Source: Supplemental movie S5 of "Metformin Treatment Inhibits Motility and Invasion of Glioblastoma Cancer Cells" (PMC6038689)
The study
The authors treat human glioblastoma/astrocytoma cell lines (SF268 and U87) with metformin and test viability, movement on a flat surface, invasion, adhesion to collagen and the PI3K/Akt pathway.

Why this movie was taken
It is the vehicle control for the experiment with the PI3K inhibitor wortmannin (100 nM, filmed in a separate movie). SF268 cells received DMSO alone and were filmed moving randomly in 2D in serum, with a 20x objective, on a stage heated to 37°C, in HEPES-buffered medium under mineral oil. Single panel, greyscale transmitted light (it looks like phase contrast; the paper does not name the mode for this assay); no fluorescent marker is mentioned. The methods give one image every 60 s or every 3 min for 2 h; the 121 frames fit 60 s, but the interval for this movie is not stated. No clock or scale bar is evident. Individual cells were tracked in ImageJ to measure their path.

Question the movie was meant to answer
How do SF268 cells move over the filming period with vehicle alone, as a baseline for comparison with PI3K-inhibited cells?

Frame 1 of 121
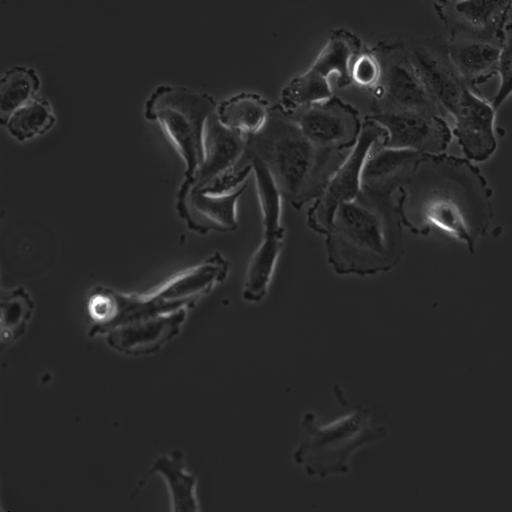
SF268 glioblastoma cells crawl by pushing out thin, actin-filled lamellipodia, gripping the substrate through integrins and pulling the body and tail forward with actomyosin. In other migrating cells, serum growth factors activate PI3K, whose lipid product PIP3 helps recruit activators of Rac, and Rac drives Arp2/3-branched actin at the leading edge. Wortmannin blocks PI3K, so these vehicle-treated cells should show the movement that occurs with the pathway left uninhibited. Serum supplies no imposed gradient, so each cell has to choose its own front.

Most cells are already attached and spread, and many look polarised. Several carry broad, flat lamellae rimmed by dark, scalloped margins, probably membrane ruffles or small folds; the large fan-shaped cell at the right of the cluster has such a rim around a thicker, brighter body that tapers to a point, as if front and tail were set. Other cells are narrow and elongated, and some small ones have ruffled margins around much of their edge, suggesting no dominant front. Many cells touch or overlap in a loose island with gaps, while others sit alone or in small groups beside open substrate. Two rounded, refractile cells are poorly spread, and could be mitotic, loosely attached or dying. One frame shows protrusive shape, but not yet speed or direction.

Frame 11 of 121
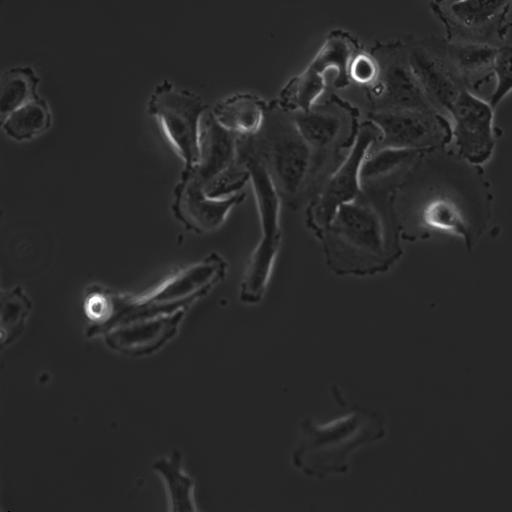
Over these ten frame intervals (about 10 min if filmed every 60 s), the cells remodel their edges much more than they travel. The whole field drifts slightly, so small shared displacements are not migration. The clearest movement is in the crescent-shaped cell at the lower left of the island: its far corner pulls in and its body becomes more compact, while its ruffled outer margin moves out slightly. That fits adhesions releasing under actomyosin tension as actin pushes the opposite side.

The fan-shaped cell above it loses its smooth front as the rim breaks into irregular ruffles and partly draws back, probably where new lamellipodium failed to adhere firmly. The broad cell at the island's lower edge starts ruffling along its lower-right margin, but that margin barely advances.

The large fan-shaped cell keeps its tail in place while the side lobe facing the broad cell creeps toward it; the ruffled rim there fades as the two margins meet and probably overlap, so protrusion is not confined to the front its shape suggested. Neither refractile cell spreads or divides. The one in the lower-left group stays round, while the one over the island's upper right keeps a teardrop point, as if one attachment still holds it.

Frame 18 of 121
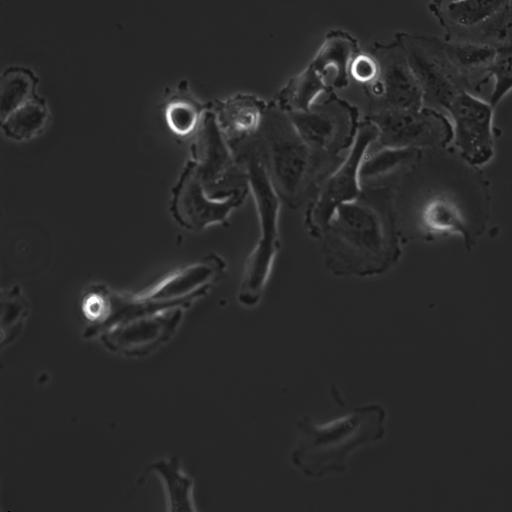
The fan-shaped cell at the upper left of the island loses its grip and rounds up. First it draws its ruffled front inward and narrows, leaving small dark remnants where the margin had been, while its tail stays anchored beside the crescent-shaped cell. Then, within a single frame interval, the tail lets go and the body becomes a compact, refractile ball near its former front. Such a slow-then-sudden course fits actomyosin tension building until the last adhesions fail and the cell recoils. Entry into mitosis is the main alternative, since dividing cells also dismantle adhesions and stiffen their cortex; detachment through injury is possible too. Division or respreading would help decide. The front withdrawal I called failed lamellipodial adhesion now looks more like the start of this rounding.

Elsewhere, displacement stays small: the isolated lower-right cell spreads a clearer lamella at its upper-right end, while the large fan-shaped cell keeps its position.

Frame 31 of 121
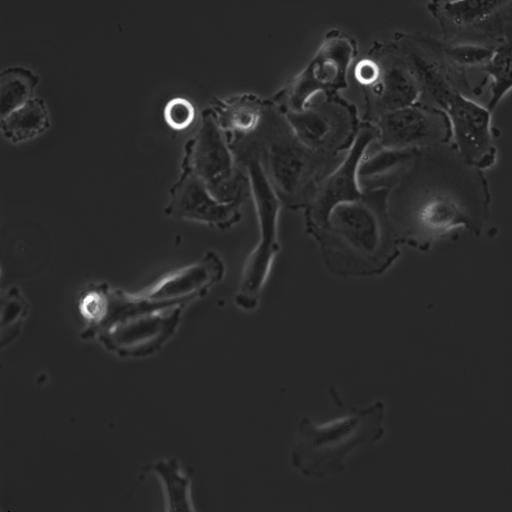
The rounding cell at the upper left of the island finishes letting go of its surroundings. It tightens from an oval into a small, brighter sphere, and its last link to the neighbouring cell disappears. Its outline stays smooth, without the blebbing typical of apoptosis, so mitotic rounding and simple detachment both remain possible; it has not divided or respread. The refractile cell over the island's upper right follows a similar path: its teardrop point draws in and it becomes a smooth sphere by about frame 26, so it too was still completing its rounding.

The large fan-shaped cell now gives up the polarity I read from its shape. Its pointed tail shortens back into the body while irregular ruffles appear along the same lower side, suggesting that rear adhesions released and actin-driven protrusion resumed there.

The crescent-shaped cell turns angular, its lower margin drawn into a taut line between corners, as expected when contractile tension pulls on membrane held at a few adhesions. The isolated lower-right cell's lamella likewise hollows between corners, so that extension did not last. With PI3K uninhibited, these cells keep reshaping but most still travel little.

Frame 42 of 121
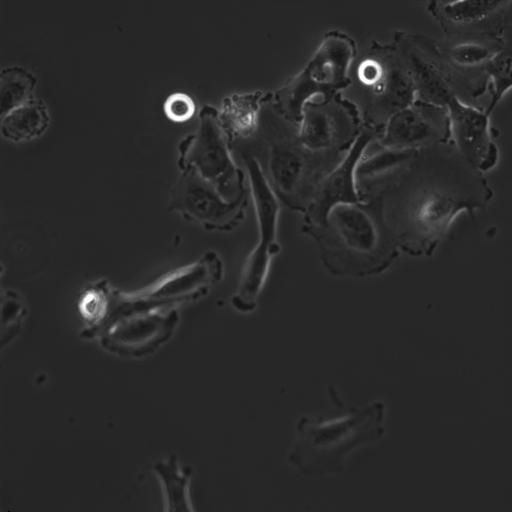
The cells around the upper-left of the island trade taut edges for active ones, again with little net travel. The crescent-shaped cell turns the lower margin that its far left corner had held straight into a convex, scalloped rim, while the corner itself thins to a faint point that has not fully let go. A likely reading is that tension along that edge eased and Rac/Arp2/3-driven protrusion took over where contraction had dominated. Its upper neighbour pushes a ruffled lobe into open space, while the small bright cell beside it becomes studded with knobs, either vigorous ruffles or blebs.

Deeper in the island, another cell holds its left flank at first, then draws it in over the last few frames into a sharp edge, consistent with local contraction. The large fan-shaped cell does both at once: its former tail side hollows into a taut arc between two ruffling lobes.

The detached sphere shifts slightly away without dividing or respreading, so mitosis remains unsupported, though not excluded; this passive shift should not count as crawling.

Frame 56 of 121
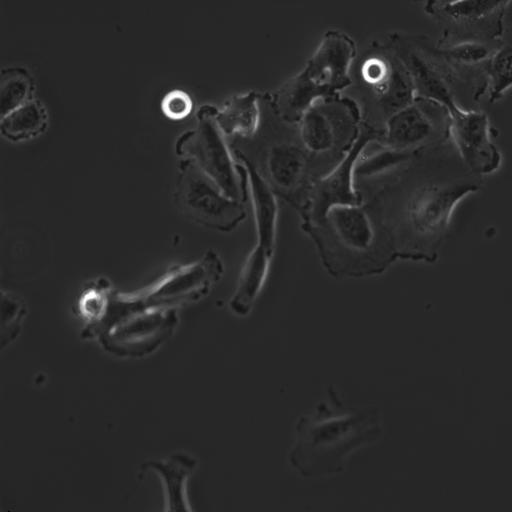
The cells keep redistributing protrusion and tension around their edges, still with little net travel. The small bright cell at the island's upper left loses its knobs gradually and flattens into an angular sheet with a sharp right edge. Transient knobs giving way to a flatter, stretched shape argue against progressive apoptotic blebbing, though they do not separate ruffles from non-apoptotic blebs. Its elongated neighbour smooths its ruffled side lobe into a thin, crescent-rimmed lamella reaching slightly farther out, probably where actin protrusion became better coordinated, while its body narrows.

The large fan-shaped cell becomes more asymmetric: its upper lobe draws into a point, its lower lobe extends sideways, and the taut arc between them deepens. A tail may be re-forming on that side, but its front has not clearly advanced. The cell at the bottom edge broadens its forked end into a two-cornered lamella, while the isolated lower-right cell loses its right-hand ruffles and gains one on its upper side. The detached sphere remains round and undivided.

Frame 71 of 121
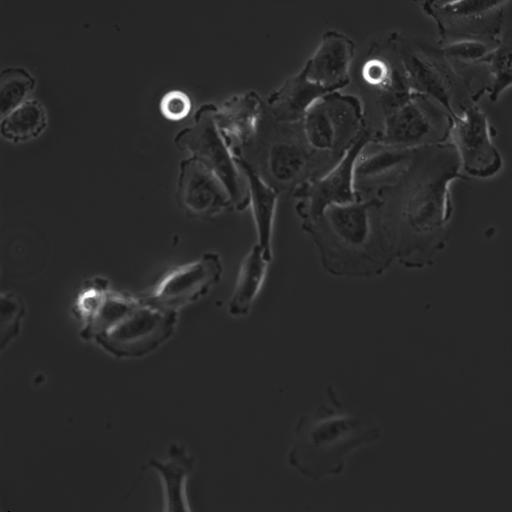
Contraction and rear release dominate this interval, and most fronts gain little ground. In the lower-left group, the elongated cell draws its long tail toward its body, leaving only thin strands toward its neighbours. Its body shortens into an oval with a sharp bright rear, while its ruffled front stays almost where it was. Actomyosin probably pulled the rear in as adhesions there gave way, completing the retraction half of a crawling step without matching protrusion.

The large fan-shaped cell keeps its taut arc at first, then loses its pointed upper lobe within a few frames; a thin ruffle then grows out past the middle of the arc while the arc is still sharp. The tail I suggested was re-forming was therefore released, repeating the earlier switch from tension to protrusion.

The crescent-shaped cell withdraws its scalloped lower margin, whereas the cell at the bottom edge does gain ground, lengthening the upper side of its lamella behind a thick ruffled cap. The cell at the island's right edge also keeps a single front: its ruffles join into one continuous cap that creeps into open space while its inner side pulls away from its neighbours. The small bright cell ruffles again along its neighbour. The detached sphere remains undivided.

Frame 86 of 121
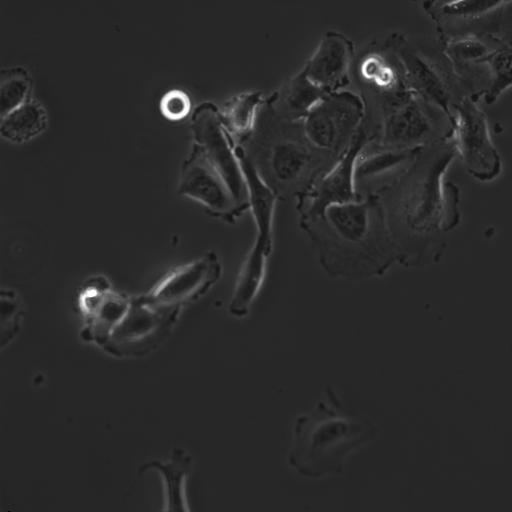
The refractile cell lying over the upper right of the island is probably dividing, after a long time as a smooth sphere. It keeps its spherical outline at first, becomes slightly angular, elongates from about frame 80, then pinches at the middle into two joined lobes by frame 86. That order fits anaphase elongation followed by an actomyosin ring driving cytokinesis, and would make this cell mitotic rather than dying. The lobes look unequal, perhaps from tilt or blebbing, so respreading of two daughters would settle it. The other detached sphere stays undivided.

Around it, the cells keep swapping protrusion and tension. The crescent-shaped cell pulls its lower margin back into a sharp, taut edge, and its upper neighbour withdraws its ruffled left lobe, narrowing while ruffles appear near its lower end. The large fan-shaped cell does the reverse: the thin ruffle that began on its arc widens into a rounded lamella past the formerly taut edge, probably through renewed actin assembly. Neither cell body travels far.

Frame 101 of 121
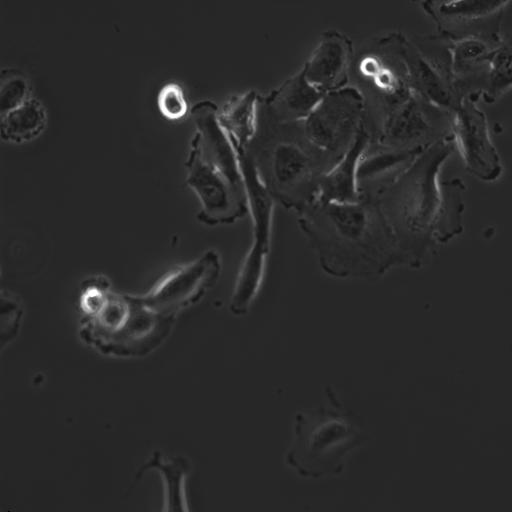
The detached sphere at the island's upper left probably begins to divide. It stays round through most of the interval, then over the last few frames lengthens into an oval and gains a dent on one side, as expected when the anaphase spindle elongates and a cleavage furrow starts to draw in. That shifts my reading of its earlier rounding from possible simple detachment toward mitosis, although two lobes have not yet formed and cortical deformation could look similar.

The cell over the upper right of the island now shows two distinct, refractile lobes, which stay close together, unequal and unspread. This supports completed furrow ingression, but not yet separation or re-adhesion of the daughters.

Among the spread cells, the sharpest event is rear release: the crescent-shaped cell's elongated upper neighbour, long anchored across it, pulls its lower end up within about four frames, probably as the last adhesions there failed. The crescent-shaped cell's far-left corner pulls in while its lower rim ruffles outward into the space. The large fan-shaped cell widens its new lamella into a thin, scalloped sheet, so this protrusion has lasted. In the lower-left group, the cell pressed against the refractile sphere thickens into a bright-rimmed oval while ruffles persist around it, so contraction fits better than full rounding. Net travel remains small.

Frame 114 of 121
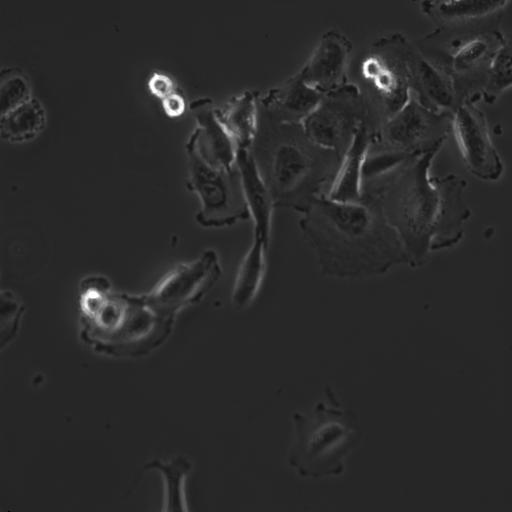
The detached sphere at the island's upper left completes furrowing, so its earlier rounding was very probably mitotic rather than simple detachment. Its one-sided dent deepens into a kidney shape, then the cell splits into two similar-sized lobes within a few frames, as expected when an actomyosin ring constricts. Both lobes turn knobbly and move apart around this point, then smooth and settle side by side. Such blebs often vent cortical pressure during cytokinesis. An intercellular bridge may still link the daughters, and neither has respread. The other pair also stays rounded.

Among the spread cells, tension dominates. The wedge-shaped cell inside the island loses its ruffled lower-left corner and pulls that flank straight. The crescent-shaped cell's upper neighbour draws its freed lower end up a little farther into a compact body, and the long, narrow cell alongside blunts its thin upper tip. The large fan-shaped cell is the exception: the lower rim of its lamella stays ruffled and edges outward, so protrusion there continues. In the lower-left group, the thickened cell beside the refractile sphere reaches its brightest around frames 105–110 without dividing.

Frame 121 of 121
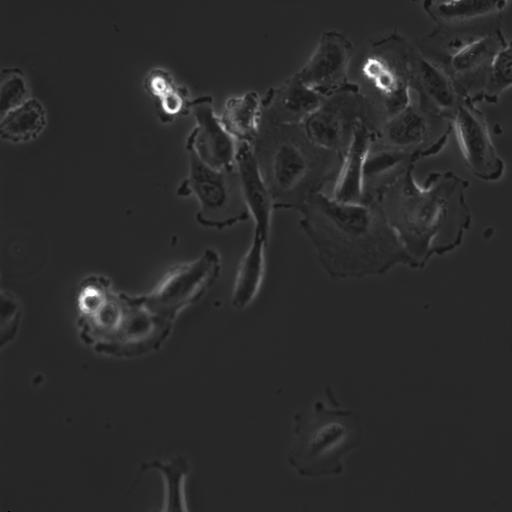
The daughters at the island's upper left begin to re-adhere. Their bright bodies stay side by side and the upper one narrows, while thin, dark, ruffled skirts emerge around both over the last few frames. This is the respreading I was waiting for, and with the earlier furrowing it makes division the firm reading: integrin adhesions are probably re-forming as Rac-driven actin flattens the cortex outward. The other pair remains rounded, so its daughters have not visibly re-adhered.

The crescent-shaped cell enlarges a small ruffled lobe on its left flank while its lower rim holds, a second protrusive site without body movement. The large fan-shaped cell loses its upper arm, leaving a deeper concave edge, while its outer rim keeps ruffling.

As a baseline, these vehicle-treated cells protrude, retract and divide actively, but competing fronts bring most of them little net travel. The cell at the island's right edge is a partial exception: it ends as a spindle behind one ruffled cap, a front that has crept about two-thirds of a mitotic cell's diameter since the start.

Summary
SF268 cells push their edges out, probably by actin assembly at adhesive lamellipodia, and pull them in by actomyosin tension; travel requires one front to dominate while the rear releases. Here, fronts rarely dominated for long. Times assume 60 s per frame. The large fan-shaped cell began with a broad front and pointed tail (frame 1), drew the tail in by about 40 min, formed a taut arc and new point by about 55 min, and released the point by about 70 min. The same cell then pushed a lamella past its taut edge (70–100 min) and kept that outer rim ruffled while its upper arm retracted (120 min). Meanwhile, one spread cell rounded up at about 17 min, began to furrow at about 100 min, formed two lobes by about 106 min, and its daughters began respreading by 120 min. A second cell, already rounding at the start and spherical by about 26 min, pinched in two by about 86 min; its daughters stayed rounded.

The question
Partly answered. With vehicle alone, the cells remain motile at their edges but mostly travel little: they ruffle, extend, retract and switch fronts, while most bodies finish near where they began (compare frames 1, 56 and 121). After subtracting stage drift, most trackable nuclei end within about a quarter of a mitotic cell's diameter of their start; the left-edge pair hardly moves. Three cells do more: the crescent-shaped cell moves its body up within the island and the large fan-shaped cell shifts inward, each by roughly half that diameter, and the cell at the island's right edge keeps one ruffled cap and advances it by about two-thirds. Speeds in absolute units need a confirmed interval and scale, and dividing cells should be excluded. This control alone cannot show what PI3K contributes. In the wortmannin movie several trackable cells also stay nearly in place, but that field is sparser, so one field of each cannot separate the drug from cell density.

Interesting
1. Both dividing cells stayed rounded for about 80 frames or more before elongating. At 60 s per frame that is longer than the roughly 50 min from rounding to chromosome segregation reported for control U251 glioblastoma cells [PMC8306299]. Delayed chromosome alignment, imaging stress or simply a slower cell line could explain it. Elongation to two lobes took only 6–7 frames in each, which suits a 60 s interval. The divisions are firm; a delay is uncertain. Imaging histone-labelled chromosomes at different light doses, with and without DMSO, would test it.

2. Taut, concave edges repeatedly become ruffled fronts (large fan-shaped cell, frames 31, 71 and 101). Around frame 68 the ruffle appeared while the arc was still sharp, so protrusion may begin before tension visibly relaxes; local Rac activation is one possible trigger. The switching is clear; its cause is a guess. A Rac biosensor, labelled adhesions and local myosin inhibition could establish the order.

3. The daughters overlying the island stayed round for at least 35 frames, while the pair beside open substrate began respreading within about 15 frames of furrowing. Substrate access may govern re-adhesion, but unequal division or injury could also explain it. With one pair of each, confidence is low. Tracking many divisions on and off neighbours, with membrane and viability markers, would help.

